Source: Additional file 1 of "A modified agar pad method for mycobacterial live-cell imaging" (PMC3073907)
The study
The authors set up a way to film single live mycobacteria over many hours. Cells from a mid-log culture are left on the cover slip of a glass-bottomed dish, covered with growth medium containing 0.6% Noble agar, and viewed from below with an inverted microscope at 37°C.

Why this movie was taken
It applies the method to Mycobacterium smegmatis (strain mc2 155 in the methods), with no drug or dye mentioned. It is a single panel of transmitted light, called brightfield by the authors, with no fluorescent marker. At each time point a stack of images was taken around an autofocus plane and one in-focus image was picked by hand. The caption says one image every 5 min over 12 h; the file has 124 frames, which does not match exactly. A clock is printed at lower left, but in the last frame it may be cut off at the left edge (it reads 4:34:07), so the total time is unsure. Scale bar 5 µm.

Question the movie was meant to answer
What do individual M. smegmatis cells do over hours under the agar pad, in size, shape, number and arrangement?

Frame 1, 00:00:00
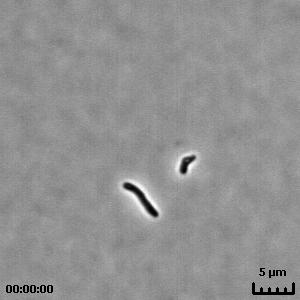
Two *Mycobacterium smegmatis* cells lie between glass and nutrient agar, which holds them nearly in one plane so that growth and division can be followed cell by cell. Mycobacteria are rods without flagella, so any rearrangement should come mostly from growth and division. Other work shows that they insert new peptidoglycan, arabinogalactan and mycolic acids near the poles, organised by Wag31 (DivIVA), rather than along the side wall as *E. coli* does. The old pole usually elongates faster, so sisters differ in size and growth. Division builds a septum near mid-cell, and the outer wall then often breaks abruptly, leaving the daughters hinged in a V. Doubling typically takes about 3 h at 37°C in rich medium.

The larger cell is about 6 µm long, gently curved, evenly dense and without a visible constriction. It is probably well into its cycle, though an internal septum would not necessarily show without a label. Its neighbour is only about 2.5–3 µm long and sharply bent, with a paler spot at the bend. It could be a very short pair hinged after division, or a single misshapen or damaged cell. Both are dense against the medium, suggesting retained cytoplasm, but only subsequent growth will show whether each is viable.

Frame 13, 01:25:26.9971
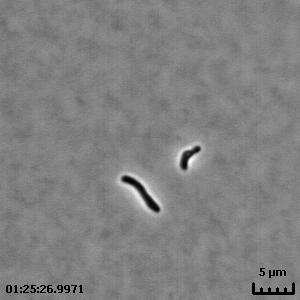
Both cells elongate without dividing, so both appear viable, but they start at very different rates; growth makes the damaged or dead reading of the bent cell unlikely. The larger cell gains only about 0.4 µm, or 8%, and keeps its gentle curve, as expected if new wall is added near the poles while the older side wall holds its shape. It shows no clear constriction, although a septum could still be forming inside.

The small cell lengthens from about 2.6 to 3.5 µm, nearly 40%. Most of this is in its narrower arm, which extends away from a bend that persists, consistent with one pole growing faster. The paler spot at the bend has faded, but whether this is one cell or a hinged pair remains unresolved.

A 3 h doubling predicts nearly 40% in 85 minutes, so the small cell already keeps that pace while its larger neighbour lags. Because both share the pad, the larger cell's slowness is probably its own, for example a delay in recovering from transfer or a stage of its cycle, rather than poor growth conditions. Both cells shift together, which indicates stage drift rather than motility.

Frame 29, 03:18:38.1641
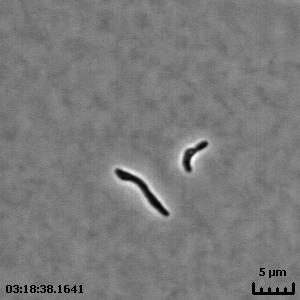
The larger cell now grows faster but still does not divide, while the bent cell begins to slow, so the two founders are changing pace in opposite directions on the same pad. The larger cell lengthens by more than a third in 113 minutes, to about 8.4 µm, against roughly a twelfth in the first 85. Both arms extend beyond a central curve that stays put, as expected if new wall is added near both poles while the older side wall holds its shape. One end thins and tapers while the other stays blunt and broad, so the poles are probably being built differently, though which is older is unknown. At this length division is probably close, and an internal septum could already exist unseen.

The bent cell lengthens by a similar proportion, to about 4.75 µm, mainly along its narrower arm, but over a longer interval than before, so its relative rate has dropped by about a third. Its paler spot is again distinct at the bend, so the earlier fading was probably focus. The narrow neck beside it could mark a division site or just a shape defect; neither arm separates.

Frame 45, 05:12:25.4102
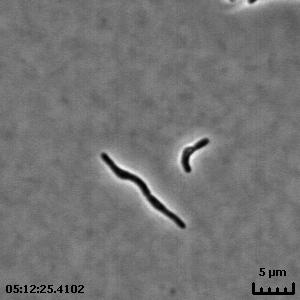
The larger cell is now in fast growth, lengthening by more than half in 114 minutes, from about 8.5 to 13.5 µm, close to a 3 h doubling. Both ends add roughly 2.5 µm, so my earlier suggestion that the poles are built differently is weakened. The formerly blunt pole has grown a straight, narrow arm, leaving its old bulge and the central curve behind as landmarks, which fits new wall being added near the tips while older side wall stays inert.

A shallow notch appears in the later half and persists, leaving arms of about 8 and 5.5 µm. It is probably a division site, and an off-centre one would give unequal sisters, but the cell has not snapped apart. In *M. smegmatis*, surface troughs can mark future division sites well before cleavage.

The bent cell gains only about 10%, so its growth lags, perhaps from wall damage. Other bacteria are reaching the field's edge, probably through growth nearby, since net drift is small.

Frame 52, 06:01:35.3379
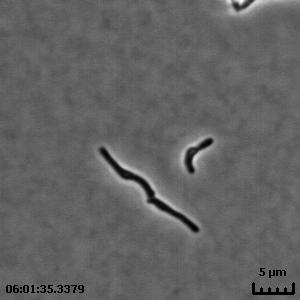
The larger cell has now divided, and its halves part gradually rather than in one visible jolt. Its notch changes little until about 5:26; by 5:33 to 5:40 the wall has given way on one side, and by 6:01 the blunt new poles have slipped slightly past each other while still touching. The shorter daughter turns by only about 1° per frame, roughly 7° in all, beginning before the break and showing no sudden step. In other work *M. smegmatis* daughters separate within about 10–20 ms after septation, either snapping into a V or staying nearly straight, and confinement favours the straight form [PMC4999543]. Images 7 minutes apart cannot time the break, but the absence of a V fits the straight form, probably because agar resists rotation; slow sliding then follows as the cells grow.

The off-centre notch was therefore a real division site. It yields unequal daughters of about 8.5 and 7 µm, each longer than the founder was at the start. Combined length rises about 15%, so growth continues through separation. The outer tips still advance, and the bulge and central curve remain with the longer daughter.

The bent cell barely lengthens and does not separate. More of the neighbouring bacteria reach into the field.

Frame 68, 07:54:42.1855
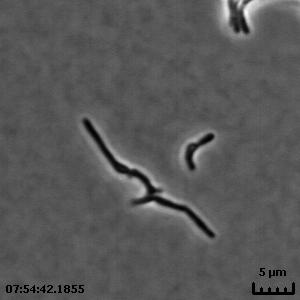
Both daughters now grow from their new poles as well as their old ones. The blunt poles made at division show little until about 6:37, then extend past each other in opposite directions: by 7:54 the shorter daughter has a new arm of roughly 2 µm, the longer one about half that. Their old tips add about 3.3 µm on the longer daughter and 2.4 µm on the shorter. In other work a new *M. smegmatis* pole grows slowly for about 2.9 h on average while Wag31 accumulates there [PMC6978421]. The lag here is only about 1 h after the wall gave way, perhaps because the septum had made the pole earlier. The faint new tips may lie slightly out of focus.

Combined length rises about 60%, near a 3 h doubling. The longer daughter reaches roughly 13 µm, and the narrowing beside its old bulge becomes an abrupt step between 7:40 and 7:54, probably a second wall rupture, though cytoplasmic separation cannot be seen. The shorter daughter, about 11.5 µm, bends more sharply but shows no clear notch; it could be bent by growth against agar and sister, or be nearing division there.

The bent cell has practically stalled. The neighbouring bacteria advance as side-by-side rods, consistent with a growing microcolony.

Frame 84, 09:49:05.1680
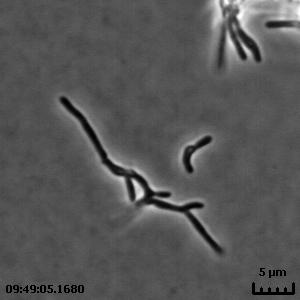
Both daughters have now divided, so the larger founder has at least four descendants, and their new poles grow past each other as side arms. The step in the longer daughter sends out a stub by 8:01 that reaches about 3 µm. The shorter daughter's bend sharpens into a corner by 8:16, a knob stands out there by 8:30, and it grows into an arm of about 2.4 µm. That bend was therefore probably a division site rather than growth pressure alone. True branching is possible, but arms arising where the wall gave way better fit new poles sliding past a sister. They start sooner than after the first division, perhaps because septation was finished well before the wall ruptured.

Old poles differ: the longer daughter's outer tip adds about 4 µm, the shorter's about 2. A fresh notch at 9:49 in the longer daughter's outer descendant may mark its next division. The shorter daughter's earlier new arm blurs as it lengthens, probably growing out of the focal plane.

The bent cell remains stalled at just under 6 µm, and the pale patch at its bend is becoming larger and lighter. Neighbouring rods splay outward.

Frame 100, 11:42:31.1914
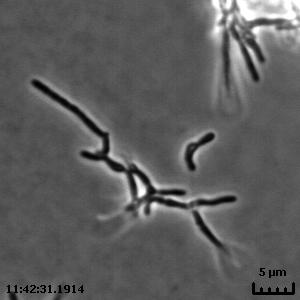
The lineage is now becoming a crossed, three-dimensional microcolony. The notch in the longer daughter's outer descendant was a real division site: a stub emerges there by 10:10 and reaches about 3 µm by 11:42. Wall ruptures along this branch fall at about 5:35, 7:47 and 10:00, so its cycle is probably nearer 2.2 h than 3 h. The outermost cell grows from roughly 9 to 13 µm, mostly at its old tip, while the part near the junction bows outward, sharpens into a corner by about 11:21 and carries a small tooth there by 11:42. The tooth favours another rupture, although buckling as the new pole pushes against its sister could have helped bend the cell.

In the shorter daughter's line, one arm more than doubles to over 5 µm, and a pale gap now parts the sisters. The outermost sister's tip and new arms at the crowded centre blur as they lengthen, which strengthens the reading that growth is tilting cells out of focus, probably into the soft agar.

The bent cell stays dense but stalled, so arrest and death remain indistinguishable. Other bacteria enter from another edge.

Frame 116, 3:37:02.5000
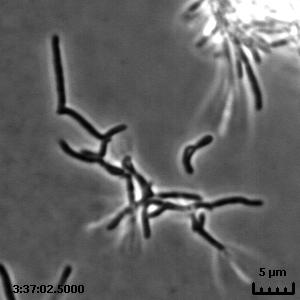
The microcolony is multiplying by many unsynchronised divisions; the clock's leading digit is hidden by a rod, so this is 13:37. The corner in the outermost cell was a rupture rather than buckling, because its tooth lengthens into a stub from about 11:49 and reaches about 3 µm. The remaining long rod then snaps between 12:04 and 12:11, swinging its outer half round by about 45°, a true abrupt snap. It follows the corner break by well under one cycle, so this roughly 13 µm "cell" probably already held more than one septum, and rupture spacing alone is a poor measure of cycle time. In *Streptomyces* one break can also trigger the next [PMC4999543]. After snapping, the outer cell grows from about 6.5 to 9 µm, almost all at its old tip; a stub at the snapped junction shows only from about 13:15.

The short cell between the 10:00 and corner breaks has two new poles, and both are slow: one creeps along its sister's arm to about 2 µm, the other is still a nub.

In the shorter daughter's line, new arms emerge by 12:32 on both sides of the pale gap, probably from further divisions. Central arms still blur, and the neighbouring colony becomes more crowded, probably piling up.

The bent cell remains stalled beside actively growing bacteria, so a cell-specific defect is likelier than general nutrient shortage.

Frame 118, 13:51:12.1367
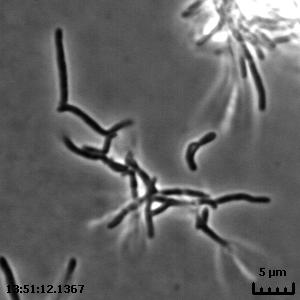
The lineage keeps growing steadily, with no new wall rupture obvious in these 14 minutes. After allowing for a small drift shared by all cells, the outermost cell lengthens from about 9.3 to 9.8 µm. That is roughly 5%, as a 3 h doubling predicts, so crowding and nutrients do not yet appear to limit the edge of the microcolony. Most of the gain is at its free old tip, and the shorter daughter's outer tip adds about 0.4 µm.

New poles also keep advancing at the junctions: a spur sharpens in the crowded centre, a smaller one emerges beside the nearby dark cell, and the rod leading toward the shorter daughter's outer cell slides further along it. These spurs probably come from divisions already completed. A pale, narrow band on that rod is now clearer and may be a future division site, though focus could enhance it.

The bent cell is unchanged, still dense with its pale spot.

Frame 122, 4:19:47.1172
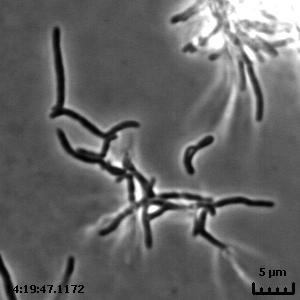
The lineage grows mainly at its tips over these 28 minutes (the clock is now 14:19), and many new poles are active as well as old ones. At the outermost corner, where the rod snapped at 12:04–12:11, the stub that first showed more than an hour after the break now extends roughly 1 µm past the junction. This new pole, probably the inner sister's, lies in line with the inner rod, and its late start is consistent with the lag after the first division. A second, smaller stub has just appeared beside it, probably the outer sister's new pole, so two poles made by one break need not start together. The outermost cell's old tip adds about 0.6 µm.

The arm from the earlier corner adds about 1 µm and the shorter daughter's outer tip about 0.7, so growth at the free edge shows no clear slowing. Beside the dark central cell, a spur lengthens steadily to about 1 µm, making a focus artefact unlikely and supporting a completed division there.

The rod with the pale band has not snapped, so that division site remains provisional. Neighbouring rods keep advancing, while the bent cell stays stalled.

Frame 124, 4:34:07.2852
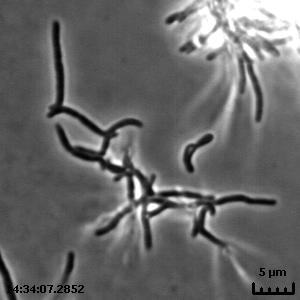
The microcolony is still growing at 14:34, with no new wall rupture evident; these 14 minutes are pure pole extension. The outermost cell gains about 0.4–0.6 µm, mainly at its free old tip. That matches the roughly 1.7 µm per hour it has kept up since it snapped free, so this tip advances at a nearly constant speed as the cell gets longer. The arm from the earlier corner adds about 0.5 µm.

The late-starting stub at the outermost junction now reaches roughly 1.4 µm, extending in line with the inner rod. That strengthens its reading as the inner sister's new pole. It nearly keeps pace with the neighbouring old tip, so once past its lag this pole has probably assembled a full elongation complex. The smaller stub beside it also lengthens, which fits a second new pole leaving its lag later.

The pale-banded rod remains intact, leaving its septum unproven. The bent cell is still arrested at just under 6 µm. Most of it stays dense, but the pale patch at its bend is now larger and lighter than in the early hours, possibly a defect or an inclusion; survival cannot be judged. The two founders' fates thus diverge under shared medium, pointing to a cell-intrinsic difference.

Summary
*Mycobacterium smegmatis* builds a microcolony by extending its rods mainly at the poles and dividing into sisters that stay joined while their new poles slide past each other. The larger founder starts at about 6 µm, gains only 8% in 85 minutes, then accelerates to about a 3 h doubling. Its central curve and old bulge persist while the tips advance, as expected if older side wall is inert. An off-centre notch gives way at about 5:26–5:40 (13.5 µm at 5:12), leaving unequal daughters that turn gradually and stay in contact. Their new poles elongate clearly only after about 6:37. Further breaks near 7:47, 8:16, 10:00 and 11:20, and a single abrupt snap of about 45° at 12:04–12:11, are followed by new-pole arms, so the lineage looks branched and becomes crossed. Some arms blur as they lengthen, probably tilting into the agar. The outermost old tip advances at about 1.7 µm per hour from the snap to 14:34. The small bent founder does the opposite of its neighbour: it grows nearly 40% in the first 85 minutes, slows steadily, and stops just under 6 µm without visible division. Septa, Wag31 and wall synthesis are not seen; their roles come from other work.

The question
The movie answers this partly. Size, shape and arrangement are clear for cells at the edge: the founder elongates (0:00 to 5:12), divides off-centre with a shallow kink (6:01), and its descendants form a junctioned, crossed network (9:49, 13:37, 14:34) rather than parallel rows. Number is only partly answered. One founder gives two daughters, then at least four descendants by 9:49 and clearly more by 14:34, but overlap, blur and invisible septa prevent an exact count. Behaviour varies between cells, since the bent neighbour arrests. With two founders and one tracked lineage, typical rates cannot be given. The clock runs continuously, with its leading digit hidden late on by an entering rod, so the movie lasts 14:34 at about 7 minutes per frame, unlike the caption.

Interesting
1. The bent founder more than doubles its length, mostly within five hours, then adds only about 0.3 µm from 6:00 to 14:34 beside growing cells, while a pale patch at its bend enlarges and lightens. This could reflect wall damage, failed division or dormancy. The arrest is clear; its cause and the cell's viability are unknown, and focus could exaggerate the patch. Its fast start argues against a poor pad or an inherited inability to grow. Fluorescent D-amino acids, a septum marker and propidium iodide would help separate these.

2. Wall rupture may lag behind septation by varying times. Two breaks along one roughly 13 µm rod came about 35–60 minutes apart, and new poles took from under half an hour to well over an hour to elongate visibly. Elsewhere the new-pole lag averages 2.9 h [PMC6978421]. I am moderately confident about the timing, less so that the rod held several septa. Wag31 and membrane markers, or RipA depletion, could test this.

3. Separation takes two forms here: mostly gradual parting with sliding, and once an abrupt snap at the free edge. Confinement is known to favour straight separation in this species [PMC4999543], so crowding and agar may decide the form. The arms that blur in the crowded centre could likewise be forced out of plane by pushing sisters. Both ideas are unproven, because images are 7 minutes apart and each shows one hand-picked focal plane. Faster imaging, the full z-stacks, or agar of different stiffness would test them.

